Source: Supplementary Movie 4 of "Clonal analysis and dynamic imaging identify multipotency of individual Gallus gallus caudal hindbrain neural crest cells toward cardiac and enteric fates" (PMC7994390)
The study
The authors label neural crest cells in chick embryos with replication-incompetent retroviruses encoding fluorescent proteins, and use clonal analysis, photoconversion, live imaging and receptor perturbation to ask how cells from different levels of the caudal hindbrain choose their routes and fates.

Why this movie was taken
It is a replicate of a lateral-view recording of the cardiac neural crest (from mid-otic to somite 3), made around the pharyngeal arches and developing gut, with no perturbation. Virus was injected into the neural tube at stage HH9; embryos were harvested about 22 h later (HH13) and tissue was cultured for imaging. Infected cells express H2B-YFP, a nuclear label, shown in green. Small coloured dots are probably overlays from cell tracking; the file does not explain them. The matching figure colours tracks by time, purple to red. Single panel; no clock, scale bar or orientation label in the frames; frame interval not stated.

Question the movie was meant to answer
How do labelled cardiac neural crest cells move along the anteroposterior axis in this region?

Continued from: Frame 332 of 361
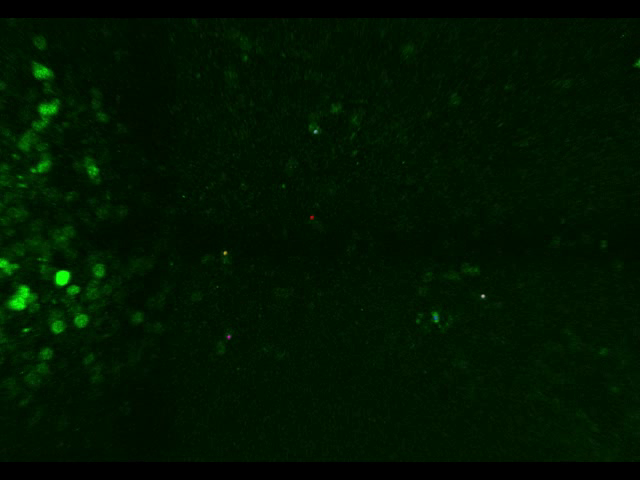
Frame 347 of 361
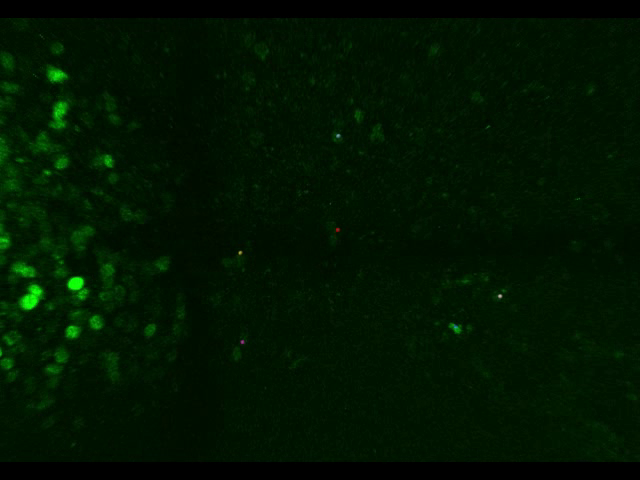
The crest cells at the front are fanning out while the tissue carries them forward. The stream advances about one nucleus width and most cells far ahead about one and a half, again fitting a stretching explant. Within that shift, the two likely daughters at the upper front move up along the front, and their arrangement turns: from one above the other they come to lie side by side, the brighter one round and the dimmer behind it. A lower front cell moves down by nearly a nucleus width, more than its neighbours. Active dispersal is plausible, though local shear could contribute.

Behind the bright survivor, a clumped signal resolves into two smooth, touching nuclei, by overlapping cells shifting or by division. The survivor remains intact as its long axis turns. Ahead, scattered apoptotic pieces become a tighter, brighter cluster with few satellites; uptake by a neighbour is possible, but refocusing would look similar.

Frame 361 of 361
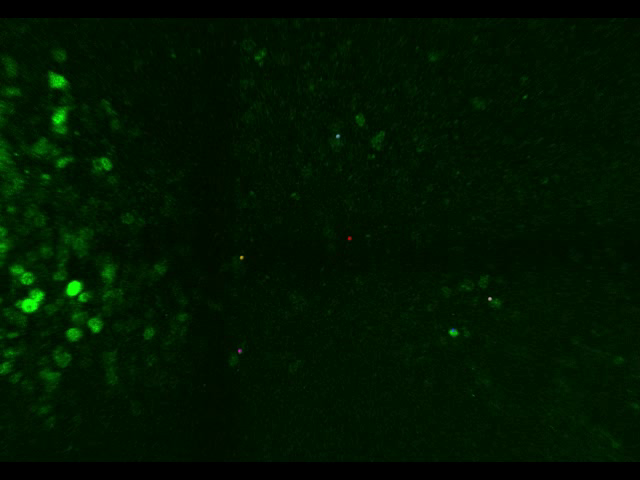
The crest stream ends the movie by sliding along its own front without advancing. Stream cells and most cells ahead move downward together by about a third of a nucleus width, so tissue displacement is the likeliest cause.

Local rearrangement continues within that shift. At the upper front, the two likely daughters of the earlier mitosis now show as two adjacent rings, one brighter than the other. They have stayed intact and together since the mitotic figures, which supports completed division. Behind the bright survivor, a broad signal resolves into two round nuclei; no condensed chromatin came first there, so overlapping cells sliding apart or into focus fits better than division. A nearby round nucleus narrows and tilts, while the survivor's long axis turns again.

Ahead, the apoptotic cluster tightens into one compact body, strengthening the case for uptake or compaction without resolving an engulfing cell. Two tracked positions move in opposite directions, but no convincing nuclear displacement matches either. The movie therefore shows local remodelling, division and cell loss more securely than directed migration, and head-tail direction cannot be assigned without orientation.

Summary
Cardiac neural crest cells leave the dorsal neural tube and move ventrolaterally, combining contact repulsion, attraction and guidance (known from other work). Here H2B-YFP marks infected cells and descendants. A compact stream at frame 1 became broader and looser by frame 361, with only modest advance of its edge. Cells exchanged neighbours, changed nuclear shape and made contacts that broke later: two bright cells separated in frames 24–39, pivoted together by 99 and parted by 144. Graded shifts and shear show that a deforming explant carried many cells. The movie holds 49 distinct images, each repeated, and faint joins between imaged fields sweep past the cells, so the explant drifted and the view was probably realigned. Large shared jumps (at 167, 294 and 332) are therefore not migration; only movement relative to neighbours counts.

Two cells probably divided (frames 54–77 and 242–272); the second left two adjacent nuclei, traceable to the end. Four labelled nuclei compacted or changed shape, then fragmented, probably by apoptosis (99–122, 174–219, 204–242, 294–332). Three were in the stream; the last lay far ahead of it.

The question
The movie answers partly. Labelled cells mostly stay in a dispersing stream, while sparse cells ahead take different paths. From frames 77 to 272, three upper tracked positions ahead moved outward by about three nucleus widths and the farthest cell by about six, while the bright survivor and the lowest tracked nucleus hardly advanced, largely following the tissue stretch. From 272 to 361, two nearer tracked positions moved forward about half as far as the survivor or less, while an upper one farther out moved a little farther than it did. That uneven order is hard to explain by uniform stretching and suggests individual movement, although shear, faint nuclei and jumping markers limit confidence. The lowest tracked nucleus went mainly along the front, but the survivor moved about as far that way, so this was probably shared motion. No orientation label exists, so anterior versus posterior movement cannot be assigned.

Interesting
1. Three deaths struck bright cells in one part of the stream, two of them neighbours of a bright cell that survived, and the second and third came close together in time and place. A shared clone, local damage, or toxicity from strong expression or light could explain this; the signal of the brightest cells is at its ceiling, so similar brightness is weak evidence of kinship. Apoptosis is likely; the cause is unknown. Test with a caspase reporter, clonal barcodes, lower light dose and uninfected controls.

2. Apoptotic debris had different fates: the first cell's lingered as a streak beside the survivor (159 to at least 197), the second's had almost gone by 242, and the last cell's compacted into one body (332–361). Neighbouring crest or other cells may engulf it. Confidence is low because focus changed. Test with membrane and phagosome or acidification reporters in full z-stacks.

3. Bright cells stayed together, pivoted and later separated, so contact need not cause immediate repulsion. In other work, colliding crest cells can travel together briefly before repelling [PMC7423382]; adhesion may prolong that phase here, or crowding may confine the cells. The contact history is fairly certain, the mechanism is not. Test by imaging membranes and N-cadherin, then perturbing adhesion or Rac/Rho signalling mosaically, with fixed tissue landmarks to subtract deformation.

